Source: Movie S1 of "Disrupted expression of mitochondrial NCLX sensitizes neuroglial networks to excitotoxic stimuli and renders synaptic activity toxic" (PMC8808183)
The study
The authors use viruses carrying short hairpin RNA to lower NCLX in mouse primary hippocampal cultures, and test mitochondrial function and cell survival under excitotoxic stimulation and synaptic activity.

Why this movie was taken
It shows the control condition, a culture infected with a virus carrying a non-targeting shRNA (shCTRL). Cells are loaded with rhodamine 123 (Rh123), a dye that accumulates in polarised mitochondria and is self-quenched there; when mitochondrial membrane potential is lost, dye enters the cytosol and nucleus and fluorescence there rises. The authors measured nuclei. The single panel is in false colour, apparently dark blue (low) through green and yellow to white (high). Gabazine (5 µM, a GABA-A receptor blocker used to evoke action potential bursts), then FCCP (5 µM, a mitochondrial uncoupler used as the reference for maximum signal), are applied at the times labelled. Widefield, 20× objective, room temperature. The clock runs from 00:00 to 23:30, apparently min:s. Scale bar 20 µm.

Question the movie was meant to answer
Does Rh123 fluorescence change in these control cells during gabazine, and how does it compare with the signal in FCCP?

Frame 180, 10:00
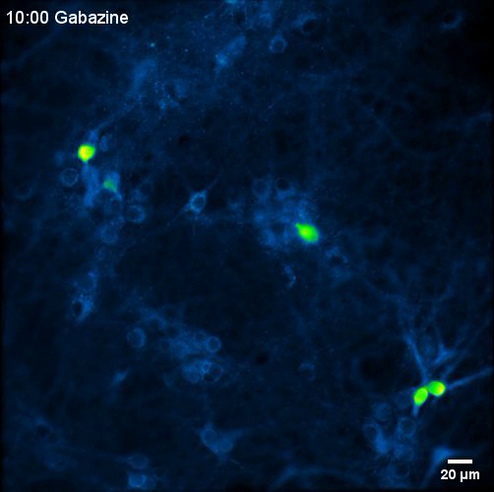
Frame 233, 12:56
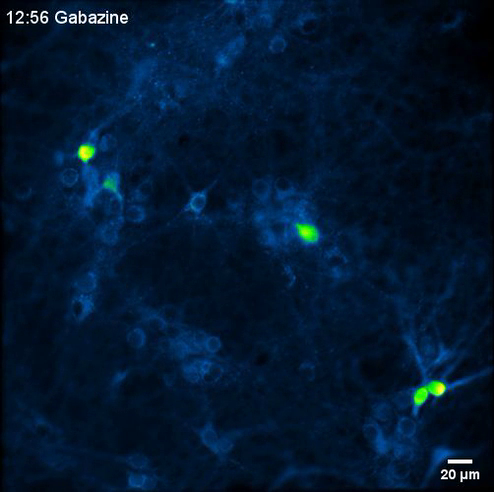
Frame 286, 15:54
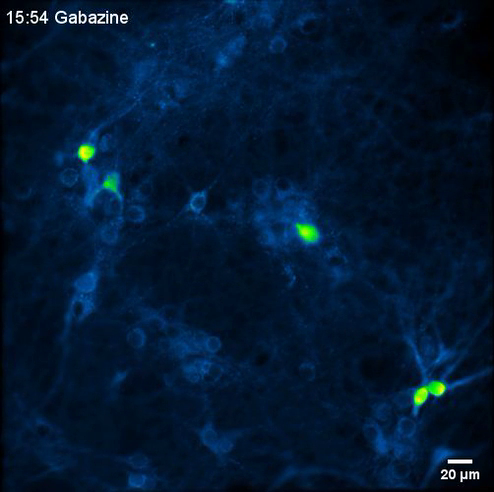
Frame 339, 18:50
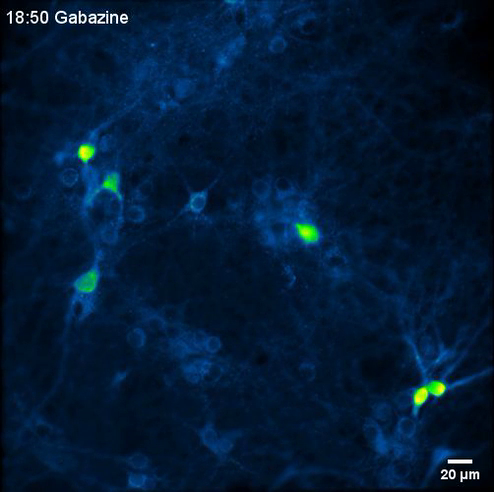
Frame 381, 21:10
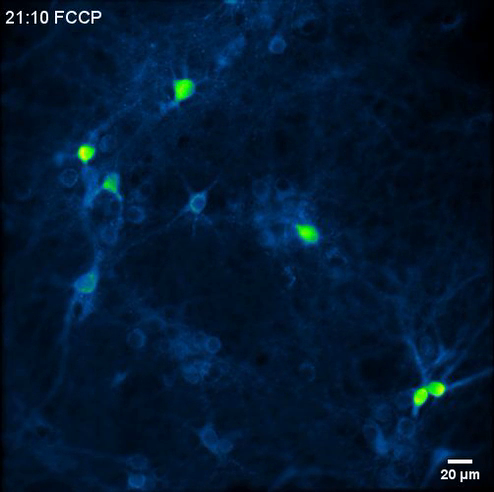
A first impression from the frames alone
Rare, asynchronous, cell-by-cell mitochondrial depolarisations in NCLX-competent control cells during gabazine. Seen: three initially dim cells raise Rh123 to about a third to a half of their later FCCP rise, starting near 08:30, 14:24 and 20:20, while touching neighbours keep dark nuclei. Known: gabazine usually evokes network-wide synchronous bursting, so a shared load would be expected to shift many cells together. Inference: each cell may cross its own calcium or energy limit after a different accumulated load, a heterogeneity that averaging nuclei would hide. Onset by drug is unproven because there is no vehicle recording and only about one minute of baseline.

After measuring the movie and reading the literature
Three of 68 control cells brighten alone
In one control field, 3 of 68 initially dim cells brighten one at a time, minutes apart, to roughly a third to a half of their final uncoupler signal, although the paper says control neurons showed no such loss; whether gabazine, the dye and light, or prior ill health causes it is untested.

First, what cannot be tested: there is no vehicle, TTX or calcium recording and no infection image, so the cause of these events is unknown. What is seen is a small but real exception in one control field.

Rhodamine 123 is dim while packed in polarised mitochondria and brightens through the cytosol and nucleus when released. During 20 minutes of gabazine the median dim cell changed by 0.7% of its later FCCP signal. Three of 68 rose past 30%. They did so alone, half-rising near 10:15, 17:00 and 20:37, and reached about 41-47% of their FCCP rise, or 32-59% allowing for uncertainty in reading intensity from the colours. The whole soma filled, processes appeared, touching neighbours kept dark centres, and the field did not drift. One cell lost about 40% of its gain and recovered it. Dye release by partial depolarisation is the likeliest reading.

That each cell crosses its own calcium or energy limit under gabazine is inference, and several measurements do not help it. Three starts this late would occur 13% of the time at a constant rate. Four of 72 somata were already bright before the drug, and three of those rose further. In the paper's own plot, control cells with mitochondrial calcium uptake blocked show a longer tail, not a shorter one. A rhodamine dye alone can cause uncoordinated rises and oscillations in hippocampal neurons (PMC3587568), although at higher exposure and insensitive to FCCP. I found no shared fluctuation, no clustering in time or space and no steady swelling, but three cells give such tests little power.

In Movie S2, with NCLX lowered, 10 of 123 dim cells pass the same 20% threshold, five of them above 70%, against none above 70% here. The two counts, one field each, are not clearly different; the sizes look different.

The useful point is a mismatch. The text says the loss was not observed in control neurons; Figure 6D keeps every control cell within about -6 to +3%, and 6F ends near 6%. These three cells are not visible in either plot. This need not be an error: only intact mCherry-positive cells were analysed and outliers were identified by ROUT. The claim may hold for the selected cells, while not for every cell in the representative field.

Single-cell, unsynchronised depolarisation is already plotted in this paper for knockdown cells and for control cells in NMDA, and is called stochastic under glutamate (PMC9313431). I score this as a new case of a known kind.

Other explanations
Causes, adding to about 100% with gabazine at 35%. 1. Spontaneous failure or prior ill health (30%). For: 4 of 72 bright at time zero; basal shCTRL death about 8% (Fig. 6A); timing fits a constant rate. Against: angular, process-bearing cells with no clear swelling. 2. Dye or light toxicity (25%). For: TMRM alone gives abrupt uncoordinated rises and slow oscillations in a minority of cultured hippocampal neurons (PMC3587568); repeated 470 nm illumination for 21 min. Against: there the dye stayed in the bath at 2.5 uM or more and the rises were FCCP-insensitive, and the authors found no light dependence under two-photon imaging; here dye was washed out and FCCP adds more. 3. Dying cells with dye redistribution, focus or movement (10%). Against: drift 0.2 px or less, flat neighbours, plateau rather than loss.
Synchrony as a separate question: fast fluctuations in active cells are uncorrelated (main mean r -0.03, shuffled range -0.09 to 0.10; S2 0.00, -0.03 to 0.04). In S2, 3 of 10 half-rises fall within 40 s (f190-198), which chance gives 24% of the time: no clustering shown, but n is small, and a slow dye sampled every 3.3 s would miss shared fast bursts. Spatial clustering of the three control cells: mean distance 142 px against 231 by chance, p=0.13: not shown.

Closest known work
Nearest: PMC8808183 (source, opened), Figs 6E and 3E: asynchronous single-cell Rh123 rises, same dye, cultures and analysis, in shNCLX with gabazine and in shCTRL with NMDA. What is left as new: the same event in 3 of 68 cells of a shCTRL gabazine field, which the text denies and the plots omit. PMC3587568 (opened, passages): spontaneous uncoordinated dye rises and slow oscillations in some hippocampal neurons with TMRM alone; similar look, no network drug; differs in dye exposure and FCCP-insensitivity. PMC9313431 (opened, passages): stochastic timing of mitochondrial depolarisation in single cortical neurons under 100 uM glutamate, simultaneous with calcium deregulation; differs in toxic stimulus. PMC3709514 (opened, passages): Rh123/FCCP method with NMDA; no lone gabazine responders in the passages read. PMC11496325 (opened, passages): not this event. PMC6725115 (Kovacs 2005): not in the open collection, not read; title only.

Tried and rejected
Corrected from my first draft: 'at least 5' initially dim S2 cells at 80-85%, and 'four' stepping together, were miscounts; a check gives 10 responders of 123, with three half-rises at f190-198, not beyond chance. 'About 40-55%' was too precise; table choice gives 32-59%. Drift, focus and display scaling as the cause: rejected, though scaling limits the amplitudes. Onset clustering in time, spatial clustering, steady swelling, common fluctuation: tested, none shown. Periodicity test on the mean trace spoiled by FCCP-edge filtering, not used. Event table for S2 in a check included FCCP frames and was replaced by checks. Baseline areas in a check are meaningless and not used.

